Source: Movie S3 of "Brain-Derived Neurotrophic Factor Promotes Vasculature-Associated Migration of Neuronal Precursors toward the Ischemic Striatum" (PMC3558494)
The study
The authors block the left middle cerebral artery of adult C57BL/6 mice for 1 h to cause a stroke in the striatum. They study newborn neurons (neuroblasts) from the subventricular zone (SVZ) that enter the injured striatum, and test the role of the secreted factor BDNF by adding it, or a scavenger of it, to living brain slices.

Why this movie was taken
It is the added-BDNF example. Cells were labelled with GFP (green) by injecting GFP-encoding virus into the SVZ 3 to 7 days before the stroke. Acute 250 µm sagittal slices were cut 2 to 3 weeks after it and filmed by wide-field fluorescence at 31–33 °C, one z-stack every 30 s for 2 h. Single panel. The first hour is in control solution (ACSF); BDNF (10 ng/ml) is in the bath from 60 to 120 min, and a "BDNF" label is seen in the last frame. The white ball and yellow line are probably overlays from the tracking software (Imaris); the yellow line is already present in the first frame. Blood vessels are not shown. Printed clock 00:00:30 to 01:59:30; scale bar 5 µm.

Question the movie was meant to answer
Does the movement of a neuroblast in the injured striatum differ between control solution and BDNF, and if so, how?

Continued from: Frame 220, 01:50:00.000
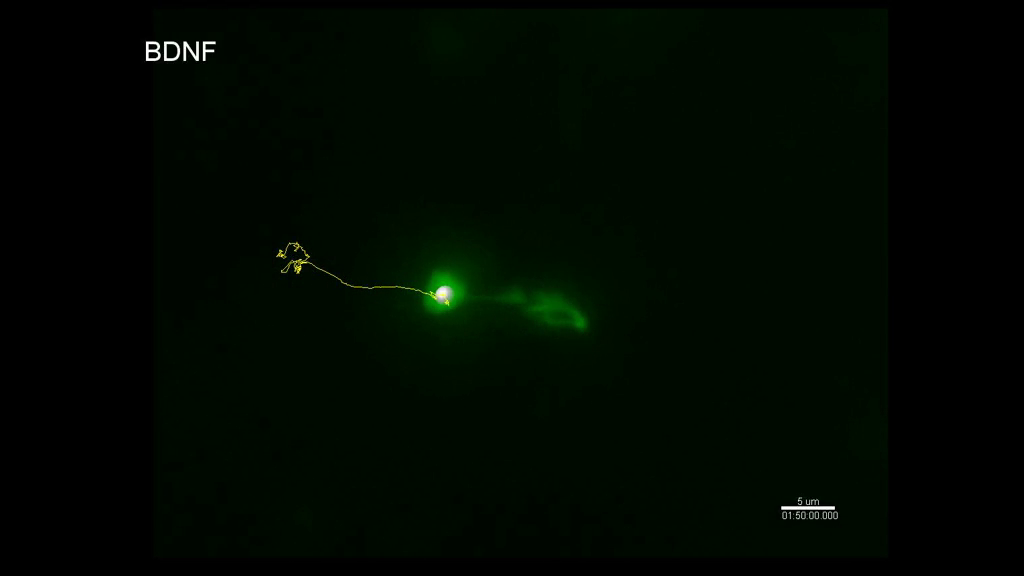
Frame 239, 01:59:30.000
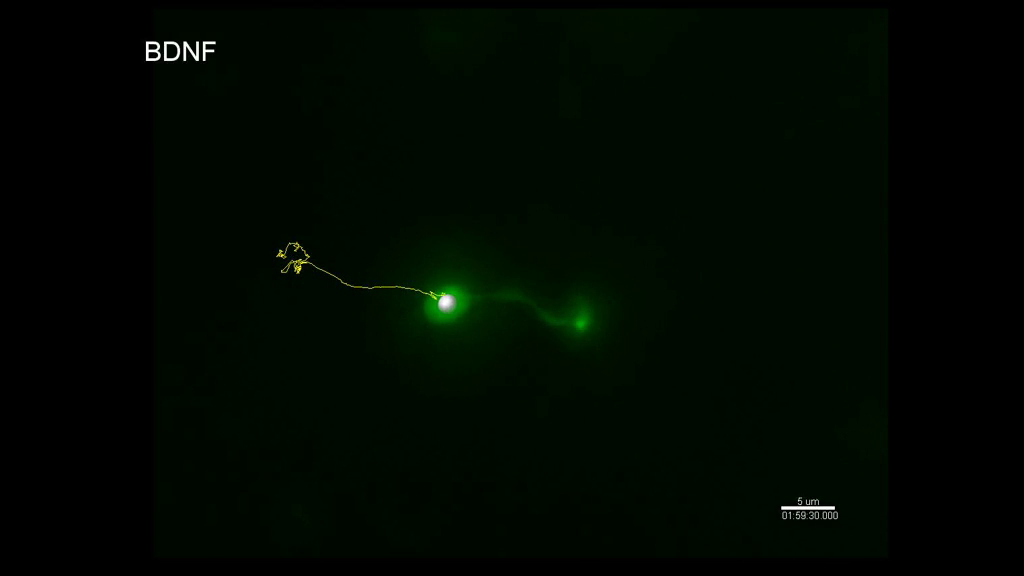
The neuroblast ends the movie paused in BDNF, with its front narrowing rather than advancing. The soma shifts about 0.8 µm, mostly sideways and in the first 3 minutes. It stretches slightly toward the process around 114 to 118 min without a jump.

The growth cone's loop becomes a fan, then an arc, and fans again. Late in the interval its cytoplasm gathers along one edge, and by 119:30 a thin, continuous, S-shaped process ends in a compact spot with a faint veil. The other protrusions were probably withdrawn as actin was lost. The swelling has merged into the process. The bend behind the growth cone was already there at the start of the movie, so it probably follows a winding path between obstacles rather than slack from shortening. The front ends close to where it began, so it has not yet re-anchored further ahead.

Overall, the soma wandered within about 3 to 4 µm in ACSF without lasting progress, then travelled about 14 µm under BDNF, mostly between 77 and 95 min. This fits BDNF promoting escape from pause, but a single cell cannot prove causation or identify the receptor.

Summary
A migrating neuroblast extends a leading process, anchors its growth cone and then brings its nucleus forward in jumps separated by pauses. In other work, microtubule motors and rear actomyosin drive these jumps [PMC7490296]; GFP shows neither here. During the ACSF hour, this cell stayed paused: its soma wandered within about 3 to 4 µm while its growth cone kept fanning and condensing about 29 µm away at the start. The soma tapered toward the process around 20–37 min, then rounded up and slipped by 40 min without a jump; it tapered and slipped again, by about 2.5 µm, between 63 and 68 min. The BDNF label appeared at 68:30. From about 77 min, the filled base of the process swelled further, and by 79 min it formed an elongated mass ahead of the tracked point. The soma then advanced until about 95 min, with a fast first shift near 79:30 and a run of about 1 µm/min from 85 to 88:30. A thickening of cytoplasm travelled ahead of it from 84:30 to 86:30 and stopped behind the growth cone. The growth cone gained no lasting ground, so the cell shortened. From 95 min the soma mostly paused, ending about 13 µm from the growth cone.

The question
Movement differed clearly between the two hours: the soma stalled in ACSF (0:30 to 40:30 and on to about 60 min), then travelled about 14 µm in BDNF, mostly between 77 and 95 min (79:00, 90:00). The change was in leaving the pause and moving the soma; its direction followed the existing process. BDNF did not abolish pauses (110:00, 119:30). The movie answers the question partly. Movement began about 9–10 minutes after the label appeared, or 17–19 after the planned switch, which fits a BDNF effect. It also fits the longer immobility of neuroblasts in rostral migratory stream slices when BDNF is scavenged [PMC4324876]. However, spontaneous exits do occur: in the companion TrkB-Fc movie, a neuroblast still in ACSF stalled for about 15 minutes and then moved roughly 9 µm in 6 minutes. One cell, with no ACSF-only second hour, cannot exclude this or show which receptor or neighbouring cell acted.

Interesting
1. The growth cone ended almost where it began, while the soma advanced along the existing process. In other work, extension of the process triggers somal translocation through membrane tension [PMC11790904]; no lasting extension preceded this one. BDNF may therefore release nuclear translocation more than front extension. The observation is firm; the interpretation is tentative. Test: film centrosome, nucleus and myosin reporters through the switch, with vehicle controls and p75NTR or TrkB blockade.

2. The soma tapered forward in ACSF and relaxed without jumping, but a larger filling at 79 min led to movement, and a packet of cytoplasm later ran ahead of the soma. Commitment may need a threshold of centrosome advance or rear contraction. I am confident of the reversal and the packet, less so of a threshold. Test: track the centrosome in failed and successful tapers and in the packet, and inhibit myosin II locally.

3. The cell paused once the distance from soma to growth cone had halved, and its front stretched at 109 min but failed to hold. It may need to re-extend first, though fading BDNF signalling or slice deterioration could also explain this. The curve in the final process was present from the start, so it is no sign of slack. This is speculative. Test: relate pause length to process length across cells, and sever processes by laser to gauge tension.

